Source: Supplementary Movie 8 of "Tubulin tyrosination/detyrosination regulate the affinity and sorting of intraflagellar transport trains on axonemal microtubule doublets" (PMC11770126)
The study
The authors ask how intraflagellar transport (IFT) trains, the motor-driven carriers inside cilia, interact with microtubules bearing different tubulin modifications. Cilia of live Chlamydomonas reinhardtii, lying over microtubules on a coverslip, are opened by a tiny detergent shot from a micropipette in ATP-containing buffer, so that ciliary contents are released near the microtubules.

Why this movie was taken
It tests a strain in which IFT140, a protein of the IFT-A complex, carries sfGFP (yellow). The microtubule (cyan) is polymerised in vitro from pig brain tubulin and TAMRA-labelled; its brighter end is the plus end. TIRF microscopy, one cropped two-colour view, 40 ms per frame, 22 °C. The printed clock runs from 0 to 4.36 s; scale bar 5 µm. Anterograde means towards the plus end, retrograde towards the minus end. The paper does not say when the detergent shot falls relative to this clip.

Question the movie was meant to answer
What does the IFT140-sfGFP signal do at the microtubule outside the cilium and, if it moves, in which direction and how fast?

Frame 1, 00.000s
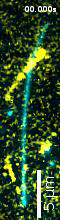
Intraflagellar transport trains are polymers of IFT-A and IFT-B complexes that carry cargo along the doublet microtubules of a cilium. In intact Chlamydomonas cilia, kinesin-2 drives them to the tip along B-tubules, where microtubule plus ends lie, and dynein-1b (dynein-2) returns them along A-tubules. IFT140 belongs to IFT-A and is present on trains travelling both ways, so its sfGFP marks trains but does not reveal which motor is active; direction must come from motion. Here the track is a single microtubule of pig brain tubulin, with no A- or B-tubule identity and with brain-type modifications. The experiment asks whether released train material can bind and walk on it, using ATP in the buffer.

A continuous IFT140-filled strand about 7 µm long crosses the microtubule obliquely toward its dimmer, minus end, with its brightest part at and just beyond the lattice. That is far longer than a single train and about right for a cilium or a large piece of one, so it is probably a cilium lying over the track with its trains merged into one line; whether its membrane is already open cannot be told. A shorter, oblique IFT140 strand beside the plus-end half points toward the tip, and small IFT140 spots overlap the lattice nearby. Overlap in one frame shows neither binding nor transport.

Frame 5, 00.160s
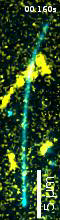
The large IFT140 assembly changes shape suddenly, and the speed argues against motors as the cause. For about 0.12 s it keeps nearly the same oblique path. Then, within one 40 ms step, the bright mass beside the lattice bends into a hook, the opposite arm reaches farther out and brightens, and the crossing shifts roughly 0.8 µm toward the plus end. That would be about 20 µm/s, whereas IFT in intact cilia runs at a few µm/s. The strand is therefore probably flexible and only partly held, pushed by flow or relaxing after a tether released. Its brightening may simply mean it came closer to the glass, deeper into the TIRF field.

IFT140 still overlaps the microtubule at the crossing, so attachment there is possible but unproven. The shorter strand near the plus end changes shape, fades and reappears as a compact clump, probably loosely held too. The microtubule stays in place, and no IFT140 shows steady travel along it yet.

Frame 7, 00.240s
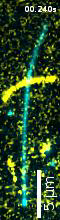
The large IFT140 structure unfolds into one smooth, continuous arc, which suggests a springy filament rather than a loose string of trains. Its hooked arm swings toward the plus end and opens out in the first 40 ms, then flattens slightly in the second. The arc is about 7 µm long, with fairly even width and brightness, and reaches the edge of the view. That suits a cilium lying across the microtubule, its trains merged into one line. The fast bending could be axonemal dynein activity, recoil or flow from the shot; the frames cannot separate these.

The crossing jumps roughly 1.2 µm plus-endward in the first 40 ms, about 30 µm/s, then nearly stops as the arc settles. This follows the swing of the whole structure and is far too fast for IFT motors, so it is not evidence of anterograde transport. The smaller IFT140 strand beside the plus-end half thins and stretches off the lattice, probably still loosely held.

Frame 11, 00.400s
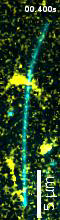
The large IFT140 structure bends into a tighter arch across the microtubule, its middle staying near the glass while both arms dim and curve toward the plus end. The loss runs inward, first along one arm and then both, until about half of its 7 µm length or less stays bright. Motors hauling trains inward is unlikely, since the farther arm would have to retract at over 10 µm/s. More probably the arms lift out of the TIRF field as the structure bends, by residual axonemal beating or flow.

In the last 40 ms the remaining bright part bulges toward the minus end and looks broader. This could be a ciliary membrane opening and its trains spreading, or a fold or blur. The crossing hardly shifts, so the middle may be held there, but nothing travels along the lattice. The smaller strand extends toward the plus end, where an IFT140 spot overlaps the microtubule nearly 2 µm from its end in most of these frames. That recurrence favours a contact, although it may just be where the strand lies across the track.

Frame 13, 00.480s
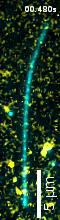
The large IFT140 structure leaves the microtubule within 80 ms, so my earlier idea that its middle was held there now looks wrong, or the hold was very weak. It first breaks into looser patches about 1 µm from its last position, toward the minus end and off to one side, with a thin IFT140 thread still reaching the lattice. By the next frame the crossing is bare. Only two small patches remain, both off the lattice and about 3.5 µm apart, the second lying farther plus-endward, near where one arm of the arch had been. At 20 µm/s or more, this is too fast for IFT motors. The structure was probably swung aside or lifted out of the TIRF field by beating, flow or recoil, with the second patch a part that still reaches the glass.

Near the plus end, the smaller IFT140 strand breaks into separate clumps, as if a chain of linked trains or a remnant were coming apart or partly leaving the glass. IFT140 overlaps the lattice at two places, nearly 2 and nearly 4 µm from the plus end, in both new frames. These are the better candidates for binding, but neither shows clear travel.

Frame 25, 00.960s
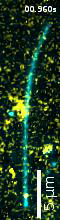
The swinging IFT140 structure now leaves a compact IFT140 patch on the microtubule, the probable landing of a train. The large structure has not been lost: it repeatedly returns to the glass beside the microtubule's middle, bright around 0.64 and 0.80 s and almost absent at 0.72 s. This fits a partly anchored cilium or axoneme still beating, or flapping in flow, and swinging through the TIRF field; the apparent rhythm may be undersampled. It starts about 1 µm off the lattice and lies against it at 0.84 s. When it withdraws at 0.88 and 0.92 s, an IFT140 patch 0.6-0.8 µm long stays on the lattice about 10.4 µm from the plus end. At 0.96 s the mass returns, broad and ragged as if frayed, and partly covers the patch, which has hardly moved yet.

Near the plus end, an IFT140 spot stays on the microtubule in nearly every frame. It ends about 0.4-0.5 µm closer to the tip, roughly 1 µm/s on average but unevenly. That is a possible start of anterograde transport, not yet distinguishable from jitter or reshaping of the strand that reaches it. The overlap nearly 4 µm back becomes intermittent, so it was probably transient.

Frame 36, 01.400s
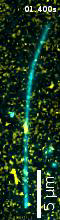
The IFT140 patch left on the lattice now makes its first sustained run along the microtubule, and the direction is anterograde. By 1.04 s the mass beside the lattice has withdrawn and the patch stands about 10 µm from the plus end. After briefly spreading to over 2 µm at 1.12 s, probably as the mass swings over it again, the patch is small and keeps advancing, about 1.5 µm closer to the plus end by 1.40 s. A bright IFT140 body reappears off the lattice behind it at 1.24 s and vanishes without carrying the patch back, so any link between the two is slack.

The speed is about 4 µm/s, and the same over the cleaner last 0.24 s, when the patch is compact. That is faster than the roughly 2.1 µm/s of anterograde IFT in intact Chlamydomonas cilia (PMC5662288). Kinesin-2 probably drives it, perhaps helped by flow, although the neighbouring strand only wobbles without a matching drift.

The spot near the plus end settles a little over 1 µm from the tip by 1.12 s and stays there through 1.32 s, then is too dim to see. This weakens my earlier suggestion that it was starting anterograde transport.

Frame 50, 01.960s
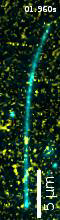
The compact IFT140 patch stays on the microtubule and keeps moving toward the plus end, but its run slows. It advances about 1.2 µm in 0.56 s: roughly 0.5 µm in the first 80 ms, then about 0.7 µm over the next 0.48 s, near 1.6 µm/s. The patch stays under about 1 µm long, so the slowing is probably real rather than reshaping. Fewer engaged motors, a rough patch of lattice, or drag from a trailing link could explain it; the IFT140 body behind it keeps flickering beside the lattice until about 1.76 s, but no steady link is visible. The slower phase is close to the 1.62 µm/s of purified Chlamydomonas kinesin-2 in vitro (PMC7652414) and somewhat below IFT in intact cilia, so kinesin-2 is a likely driver, although IFT140 alone cannot identify it.

Flow explains this poorly: the patch follows the lattice while the neighbouring strand alternately lengthens and breaks into clumps without drifting along. Near the tip, IFT140 flickers about 1 µm from the end without clear progress. No retrograde run appears.

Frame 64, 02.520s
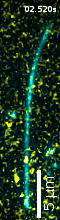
The compact IFT140 patch speeds up again and gives the clearest evidence so far of processive anterograde transport. It advances nearly 2 µm in 0.56 s, roughly 3.4 µm/s, to about 5 µm from the plus end. It follows the lattice with only modest changes of pace and stays about 1 µm long or less, so reshaping cannot explain the gain. It dims briefly at first but reappears farther along, consistent with one train or a small train fragment held by several motors.

The present speed exceeds the roughly 2 µm/s of anterograde IFT in intact cilia, while the preceding slow stretch fell below it, so the train's load or its number of active motors probably changes along the way. The plus-end direction still favours kinesin-2, perhaps with less drag outside the cilium. The neighbouring IFT140 strand fades, returns and creeps perhaps half a micrometre toward the plus end, so a weak flow or a sliding fibre cannot be excluded, but it moves far less than the train. The spot near the tip is mostly absent and returns at 2.52 s, and no retrograde run appears.

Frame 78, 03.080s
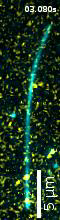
The IFT140 patch keeps running toward the plus end without a pause or reversal, and at a steadier pace than before. It covers about 1.9 µm in 0.56 s, roughly 3.4 µm/s, and ends a little over 3 µm from the tip. It stays compact and centred on the lattice, as expected for a train fragment carried by a team of engaged motors. The agreement with the preceding run makes about 3.5 µm/s a fair estimate of its present speed. Although this resembles retrograde IFT in intact cilia, the plus-end direction favours kinesin-2 over dynein-1b; the marker shows neither motor.

Farther toward the minus end, an IFT140 remnant swings from one side of the lattice to the other while staying about 13 µm from the plus end. It is probably tethered and fluctuating, not transported. A small IFT140 spot is now steady on the lattice about 1 µm from the plus end, where a spot has been seen on and off since about 1.1 s, so material is probably held there. The nearby strand shifts about half a micrometre plus-endward and reshapes, much more slowly than the train.

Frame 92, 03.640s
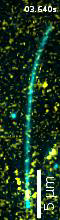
The IFT140 patch continues its anterograde run, covering about 1.7 µm in 0.56 s, or roughly 3.2 µm/s, to about 1.6 µm from the plus end. With no clear pause or reversal, this third stretch at a similar pace strengthens the case for processive, motor-driven transport, probably by kinesin-2.

The patch stays mostly near 0.7 µm long and appears close to 1 µm only at the end, when it comes up against the spot held about 1 µm from the tip. That spot stays put as the train approaches, then from about 3.60 s is no longer separable from the train's leading edge. The two have therefore probably begun to overlap, which would lengthen the signal without any stretching of the train; fading of the held spot is also possible.

The beaded IFT140 strand beside this half of the microtubule repeatedly seems to touch the passing train. It may be linked train material or a ciliary remnant on a flexible tether, but it mostly reshapes in place rather than keeping up. The remnant toward the minus end moves off the lattice without travelling along it, and no retrograde run appears.

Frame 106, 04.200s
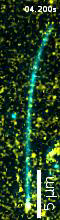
The IFT140 train reaches the plus end and slows as it arrives. It covers about 1 µm in 0.56 s: nearly 3 µm/s until about 3.88 s, then roughly 1.3 µm/s. The slowing starts as its front comes close to the tip and its signal overlaps the site, about 1 µm back, where a small IFT140 spot had been sitting. By 4.20 s the train overlaps the microtubule tip and remains bright. Probably the leading motors have run out of lattice while rear motors still hold and push; the material already held near the tip, or drag, could also slow it.

Slowing at the tip fits a motor-driven train but does not rule out flow, since anything confined to the lattice would stop where the lattice ends. The beaded IFT140 strand beside the lattice keeps reshaping but is left behind as the train moves on, so any link between them is slack or broken.

In cilia, trains convert to retrograde transport at the tip, and structures of both train types indicate that the anterograde train must first disassemble completely (PMC11349379). Here none reverses, but the train has only just arrived. The remnant toward the minus end fades without travelling.

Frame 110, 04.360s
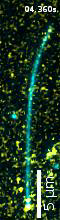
The IFT140 train has stopped at the plus end and stays there to the end of the clip, neither falling off nor turning back. At its earlier pace it would have covered about 0.5 µm in these 0.16 s, so the end of the track, rather than loss of binding, probably halts it. Its signal alternates between one broad patch, as at 4.32 s, and two spots about 0.8 µm apart, as at 4.24, 4.28 and 4.36 s. The rear spot lies about 1 µm from the tip, the same place where a small IFT140 spot sat before the train arrived. It is therefore probably that held material showing again behind the train, rather than the train splitting or starting a retrograde run, although a piece shed by the train cannot be excluded.

The beaded IFT140 strand shortens to clumps beside the lattice without following, and the larger clump on the other side only reshapes.

Overall, the train travelled about 10 µm anterogradely from 0.88 to 4.20 s, near 3 µm/s on average. Kinesin-2 probably drove it, so brain tubulin without B-tubule identity seems sufficient as track.

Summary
IFT trains are polymers of IFT-A and IFT-B that carry cargo along ciliary doublets, with kinesin-2 driving them toward plus ends and dynein-1b back. Here IFT140-sfGFP marks IFT-A released beside a single brain microtubule. From 0 to about 0.96 s, a large IFT140 structure about 7 µm long, probably an opened or opening cilium, bends across the lattice, leaves it and repeatedly returns. These movements are too fast and too irregular for transport. At 0.84 s it swings against the lattice, and when it withdraws at 0.88 s a compact IFT140 patch stays behind, so the patch probably came from it. The patch, probably one train or a fragment, then runs toward the plus end: about 10.4 µm from the tip at 0.88 s, 8.3 µm at 1.40 s, a little over 3 µm at 3.08 s, and overlapping the tip by 4.20 s. It slows on arrival and remains there at 4.36 s. A smaller IFT140 spot sits about 1 µm from the tip from about 1.1 s, on and off, and shows again behind the arrived train. Other IFT140 material flickers, reshapes or swings on tethers; a strand beside the plus-end half creeps about 1 µm plus-endward after 2 s, well below the train's speed.

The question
Released IFT140 binds the microtubule and moves anterogradely. One patch covers about 10 µm between 0.88 and 4.20 s, near 3 µm/s on average: about 4 µm/s to 1.40 s, near 1.6 µm/s to 1.96 s, then 3.2-3.5 µm/s to 3.64 s, before slowing at the tip. The movie answers clearly for direction and approximate speed of this train; the frames at 0.88, 3.08 and 4.36 s show the start, middle and end. No sustained retrograde run appears. Flow alone is unlikely, because the patch follows the lattice while neighbouring material stays put or lags far behind, and because the authors report no motile events when a membrane glycoprotein, a radial spoke protein or an outer-arm dynein subunit is labelled instead. Flow could still affect its speed. One train cannot show how general the behaviour is, and IFT140 does not identify the motor, though kinesin-2 is likely.

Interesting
1. For most of its run the train moves faster than the roughly 2.1 µm/s of anterograde IFT in intact cilia (PMC5662288) and than purified Chlamydomonas kinesin-2 in vitro, 1.62 µm/s (PMC7652414), yet it slows to about 1.6 µm/s for half a second. Less drag from membrane and cargo, changing motor number, a trailing link or residual flow could explain this. The speeds are fairly sure, the cause is not. Compare many trains on microtubules oriented with and against the shot, with beads reporting flow.

2. The train halts at the plus end and neither detaches nor reverses. The two spots seen at the end are probably the train at the tip and the material already held about 1 µm behind, not a split train. Conversion to retrograde transport appears to require the anterograde train to disassemble completely (PMC11349379), which a train still held at the tip may not yet have done. Confidence is low on its fate, since only 0.16 s follows arrival. Record for longer, labelling kinesin-2, dynein-1b and IFT-B together.

3. An IFT140 spot about 1 µm from the tip stays put while the train runs up to it. It could be a fragment lacking active motors, or material stuck to glass. Confidence is moderate that it does not travel after 1.1 s, low that it is bound. Test with labelled motors, ATP removal and fields without microtubules.

